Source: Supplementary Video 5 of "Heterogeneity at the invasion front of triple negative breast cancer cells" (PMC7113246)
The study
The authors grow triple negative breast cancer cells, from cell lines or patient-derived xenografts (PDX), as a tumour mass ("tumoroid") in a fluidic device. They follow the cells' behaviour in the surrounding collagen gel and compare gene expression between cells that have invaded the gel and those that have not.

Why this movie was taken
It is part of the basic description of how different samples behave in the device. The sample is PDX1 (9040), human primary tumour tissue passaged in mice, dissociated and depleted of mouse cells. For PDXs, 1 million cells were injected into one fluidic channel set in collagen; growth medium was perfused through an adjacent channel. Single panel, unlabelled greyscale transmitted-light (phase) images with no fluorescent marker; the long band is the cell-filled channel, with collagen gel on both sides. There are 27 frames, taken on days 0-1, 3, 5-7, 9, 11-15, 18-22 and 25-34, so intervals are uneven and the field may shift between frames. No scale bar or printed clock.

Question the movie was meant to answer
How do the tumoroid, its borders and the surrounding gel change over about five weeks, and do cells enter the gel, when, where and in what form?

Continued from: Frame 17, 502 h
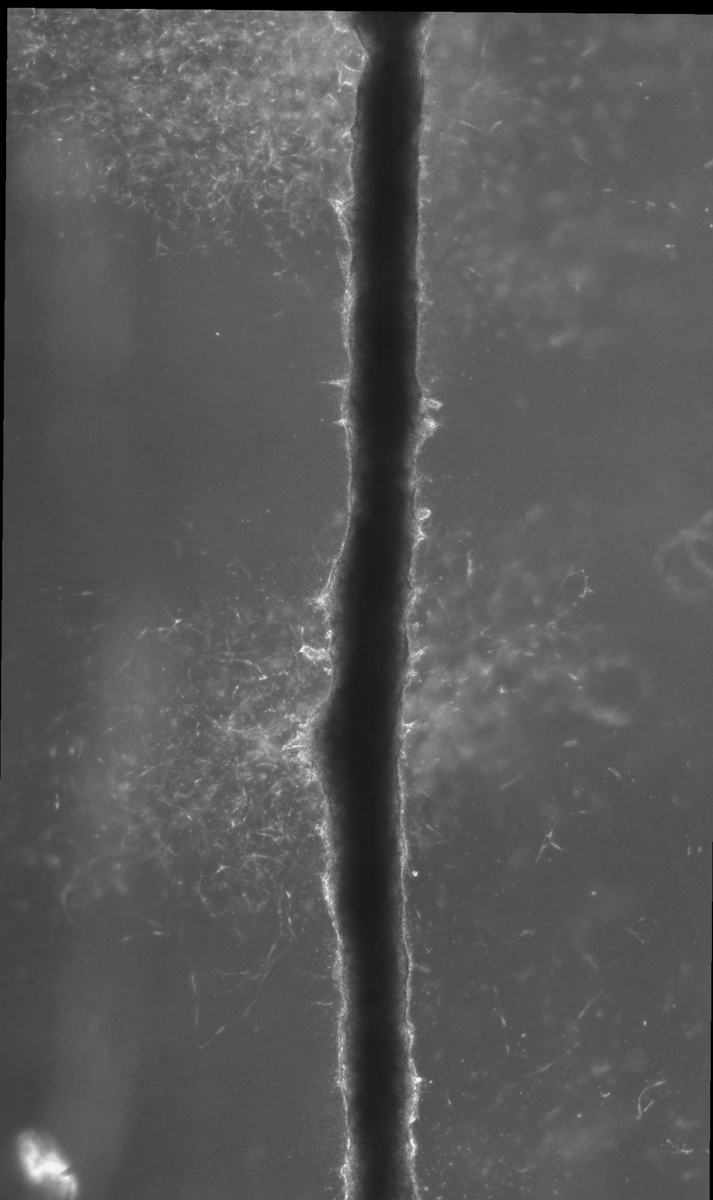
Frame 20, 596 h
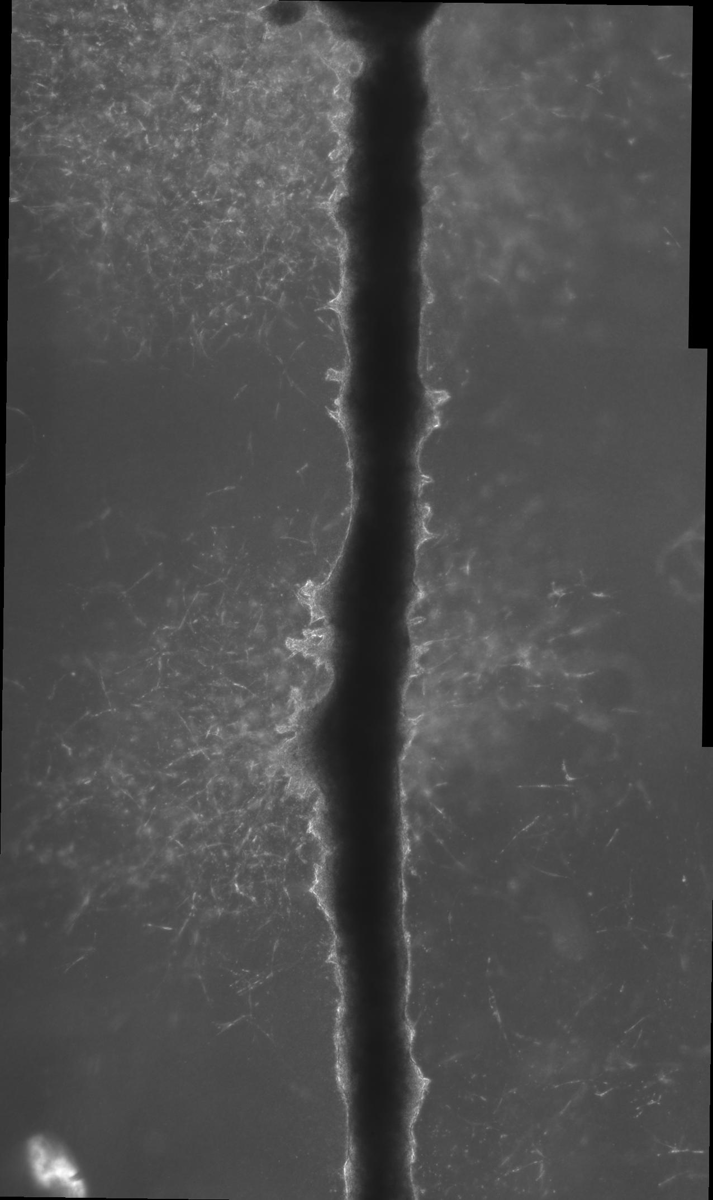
The invaded hotspots are now spreading toward one another along the border, and the tumour mass itself is thickening noticeably. Beside the upper crowd, invaders advance down the wall at a fairly even pace, about a quarter of a channel width per day; the larger step by 534 h spans roughly three days without images. Scattered slender cells also extend above the lower-middle fan, narrowing the nearly empty gel between the two. Continued recruitment, wandering and probably division could all drive this spread.

The dense upper stretch of the mass widens by roughly a fifth to a quarter, the rest by about a tenth, and the bulge behind the fan pushes outward. Proliferation may now outpace cell loss, or remodelled collagen may yield more easily.

Along these active borders, cells build more blunt, toothed clusters, and those above the fan thicken into persistent tufts up to about half a channel width. These look like small multicellular outgrowths coexisting with single-cell invasion, but none becomes a long cohesive strand. Opposite the fan, slender cells still radiate outward, though their later blur makes further gain uncertain.

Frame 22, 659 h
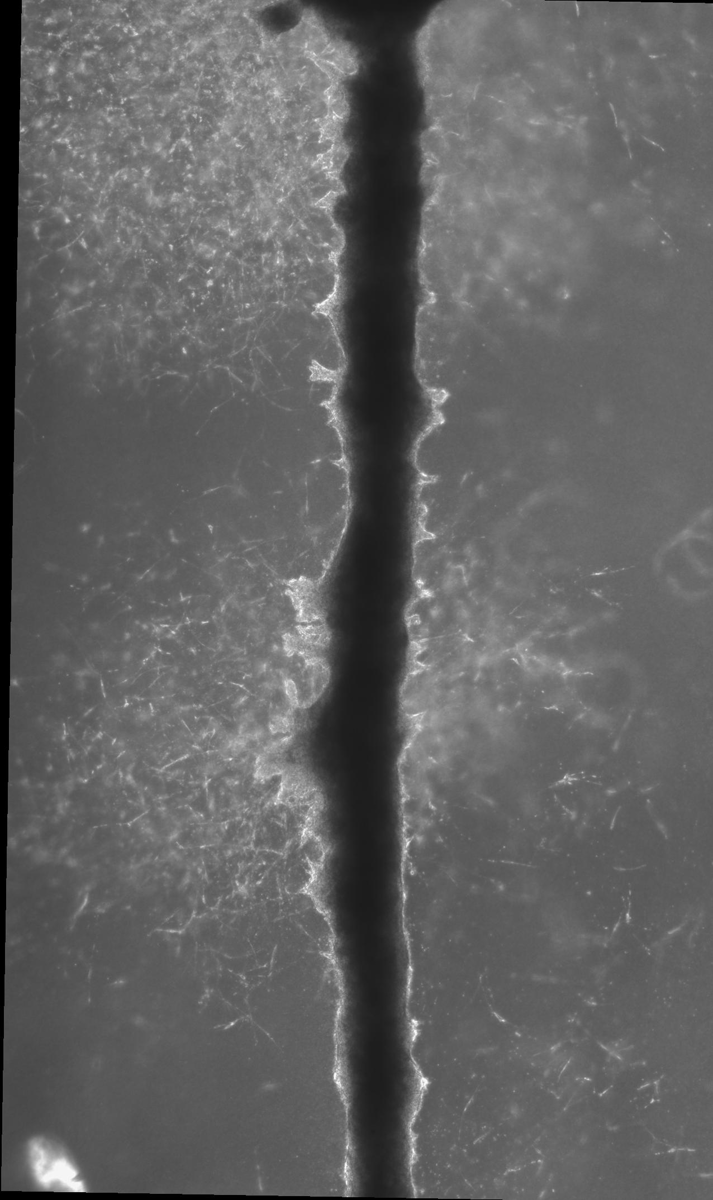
Invasion keeps spreading at the hotspots, while the tumour mass swells a little further and bulges at local points along its edge. The upper crowd advances down the wall by about half a channel width, further narrowing the sparse gel above the fan, although brighter contrast exaggerates its density. On the opposite side, the blurred group beside the upper stretch looks denser, and more slender cells populate the distant lower gel; they could be migrants, daughters of dividing cells or cells newly in focus. The fan opposite gains little ground.

The upper mass widens by only a few per cent more, but a dense, dark knob begins to protrude from it toward the crowd, probably local growth or buckling. The tufts above the fan broaden and begin to merge, the bulge behind it grows a translucent multicellular shoulder, and one upper stub on the crowd side lengthens and flares after 628 h. Cohesive cells are probably pushing into collagen already loosened by invaders, so edge expansion and single-cell dispersal proceed together.

The slender cell that stayed put below the fan until 502 h can no longer be recognised, but a branched cell nearby holds exactly the same place, so some invaders are anchored or quiescent.

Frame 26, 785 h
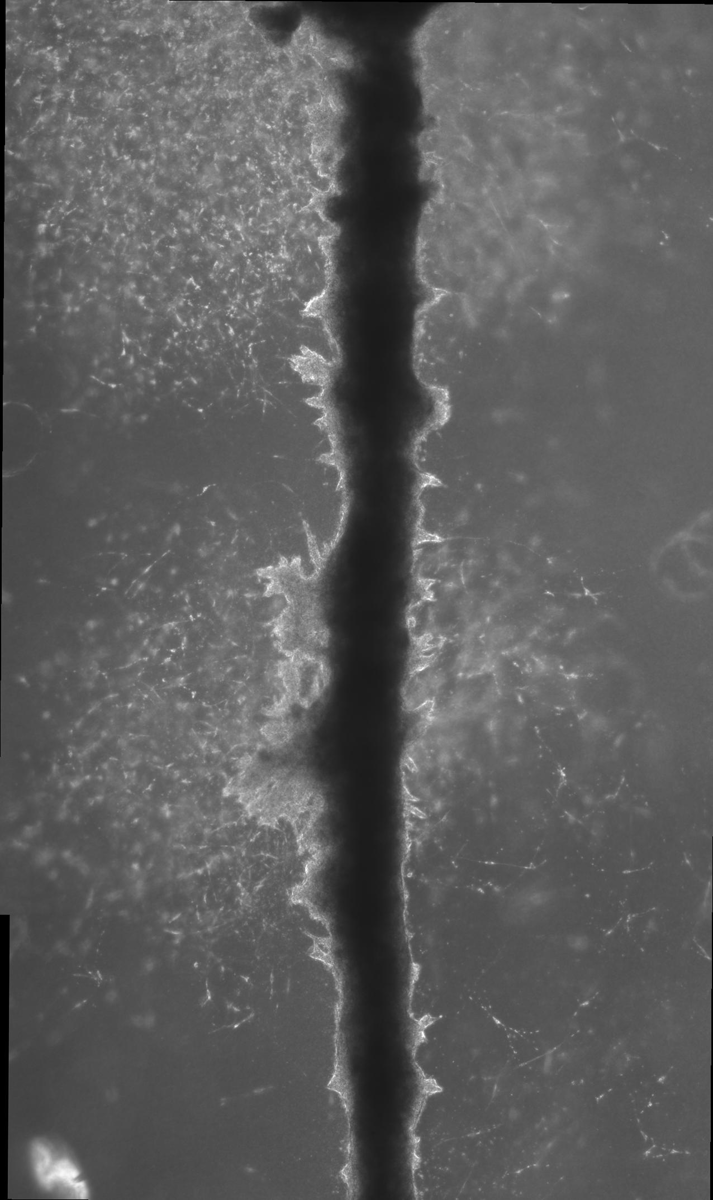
Collective growth now leads invasion: cohesive cells push the tumour edge outward as a broad, toothed sheet, while the front of dispersed cells stalls. The upper crowd's edge advances about four times more slowly than before 659 h, and many of its cells look shorter and rounder. The tufts above the fan fuse into an almost continuous shelf, leaving one small gap ringed by cells. The shoulder over the bulge advances step by step, from somewhat under one channel width beyond the dense core to more than one, and a darker tongue of mass thickens behind it.

This steady gain, unlike the earlier spike turnover, suggests that proliferating cells held together by adhesions are filling collagen already loosened by single invaders, though incoming cells could contribute. The sheet still shows no long strand.

The same change appears elsewhere. The flared upper stub opens into a toothed fan, a narrow translucent plate grows beside the upper crowd, and on the opposite border the paired stubs fuse into a rounded lobe. Dense, dark knobs now bulge from both sides of the upper mass. Short spikes also multiply opposite the fan, while distant cells in the lower gel become branched and sometimes nearly touch.

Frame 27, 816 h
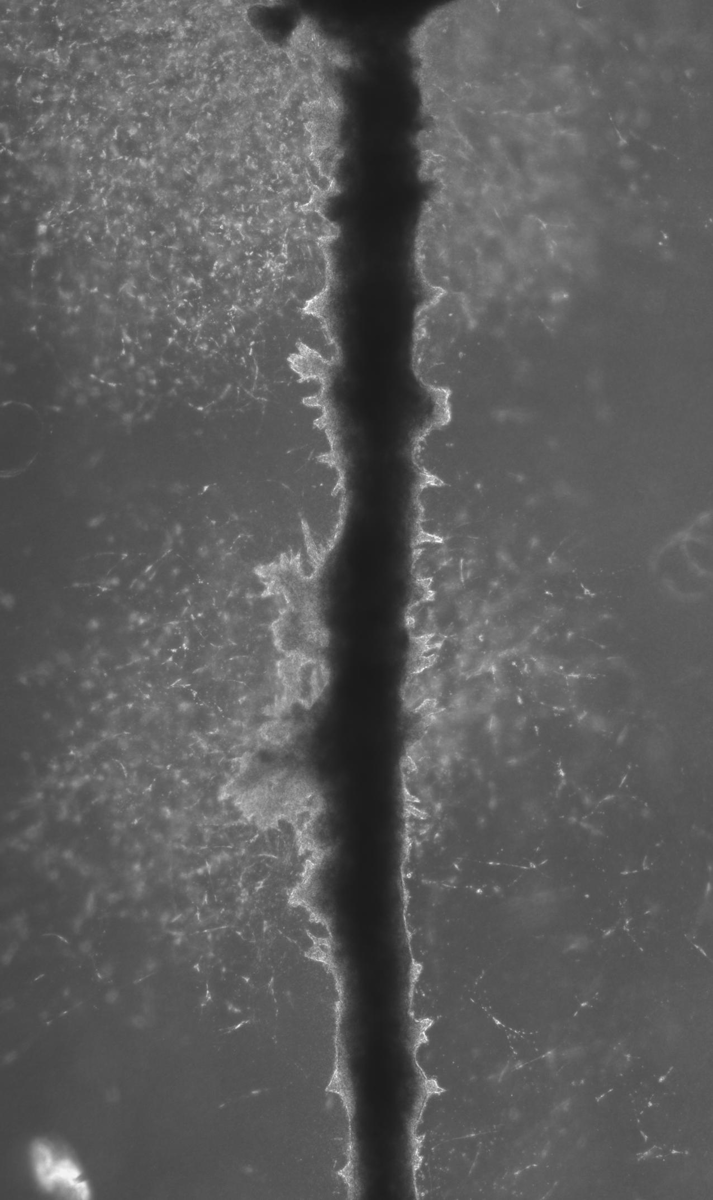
The system settles rather than starting a new phase: the cohesive sheet nearly stops advancing while a few single cells keep rearranging around it. The shoulder over the bulge gains only a sliver at its tip, the shelf and its toothed clusters keep their outline, and the dense core holds its width. The steady push I described at 785 h may have slowed, perhaps because the sheet has met stiffer collagen or is pausing, but these last two images are only about a day apart, too short to call it arrest.

Below the fan, several slender and branched cells stay at the same spots, including the branched one that has held its place for more than a week, so many distant invaders now seem anchored or slow. Farther out, other cells change position and a few elongated ones appear, through migration, division or a focus shift.

At the end of the record, the mass, its collective outgrowths and dispersed cells coexist; no long cohesive strand has formed.

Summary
Packed tumour cells first compact, probably by rebuilding adhesions and contracting, then colonise the collagen in two ways. By 63 h the walls had drawn in by about a third, pulling nearby gel with them, and slender single cells had entered the gel from both borders. By 126–188 h cells lay two to more than three channel widths away, while the mass held its width. From 157 h one border site became a fan, and by 282 h invasion concentrated at a few hotspots. By 596 h recruitment, probably with division, had turned these into crowded, less radially ordered fields.

Early border spikes came and went. The dense core thickened slowly from about 345 h and more clearly by 534 h, ending about 45% wider than at its narrowest, or two thirds of its starting width. Clusters beside the fan became tufts by 596 h and fused by 785 h into a toothed, cohesive sheet, while the dispersed front slowed. Some dispersed cells were nearly stationary. Adhesion and proteolysis are inferred, not seen; inward gel movement is seen, but the force behind it is not.

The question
Partly answered. Cells clearly enter the gel by 63 h, first as separate slender cells at both borders (63–188 h), then as dense fields at hotspots (314–596 h). The mass compacts early, stays nearly constant, then thickens; its border changes from smooth (0 h) to spiky (157 h) to broad collective outgrowths (785–816 h). I saw no long cohesive strand.

Without a label or tracking, the frames cannot separate migration from division, or confirm that every cell is human. Labels are evenly spaced but imaging was not: the apparent surges at 377 and 534 h follow skipped days (day 15 to 18 and 22 to 25). On the imaging days, the upper crowd's front moved at a nearly even rate, about a quarter of a channel width per day, until about day 29, then slowed about fourfold.

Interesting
Single-cell invasion precedes collective growth at the fan: cells leave there from 157 h, tufts thicken by 596 h, and a sheet forms by 785 h. Pioneers may prepare the collagen. I am sure of the order and unsure of the cause: the lower-opposite gel gained no comparable sheet, the upper crowd only a narrow plate, and the study's second PDX sample filled its gel densely with no toothed sheet that I could see. In another cell type, later cells did not benefit from earlier ones' tracks (PMC8956187). Collagen reflection imaging, protease inhibition and ablation of early invaders would test this.

Hotspots persist for weeks while the lower border, especially on the fan side, releases few cells. The second PDX sample invades along nearly its whole border, so patchiness is not a fixed feature of the device. Invasive clones, local nutrient supply, fluid pressure or gel flaws could explain it; in a similar device, invasion differed between the two sides, probably with fluid pressure (PMC5589910). Barcoded or multicolour cells, replicate devices and flow reversal would separate these.

Some distant cells stay put, including a branched one below the fan from 534 h to the end, and others become branched. They could be quiescent tumour cells or residual mouse fibroblasts. I am fairly sure of the persistence, but not of identity. Human-specific staining, EdU and hourly tracking would test it.

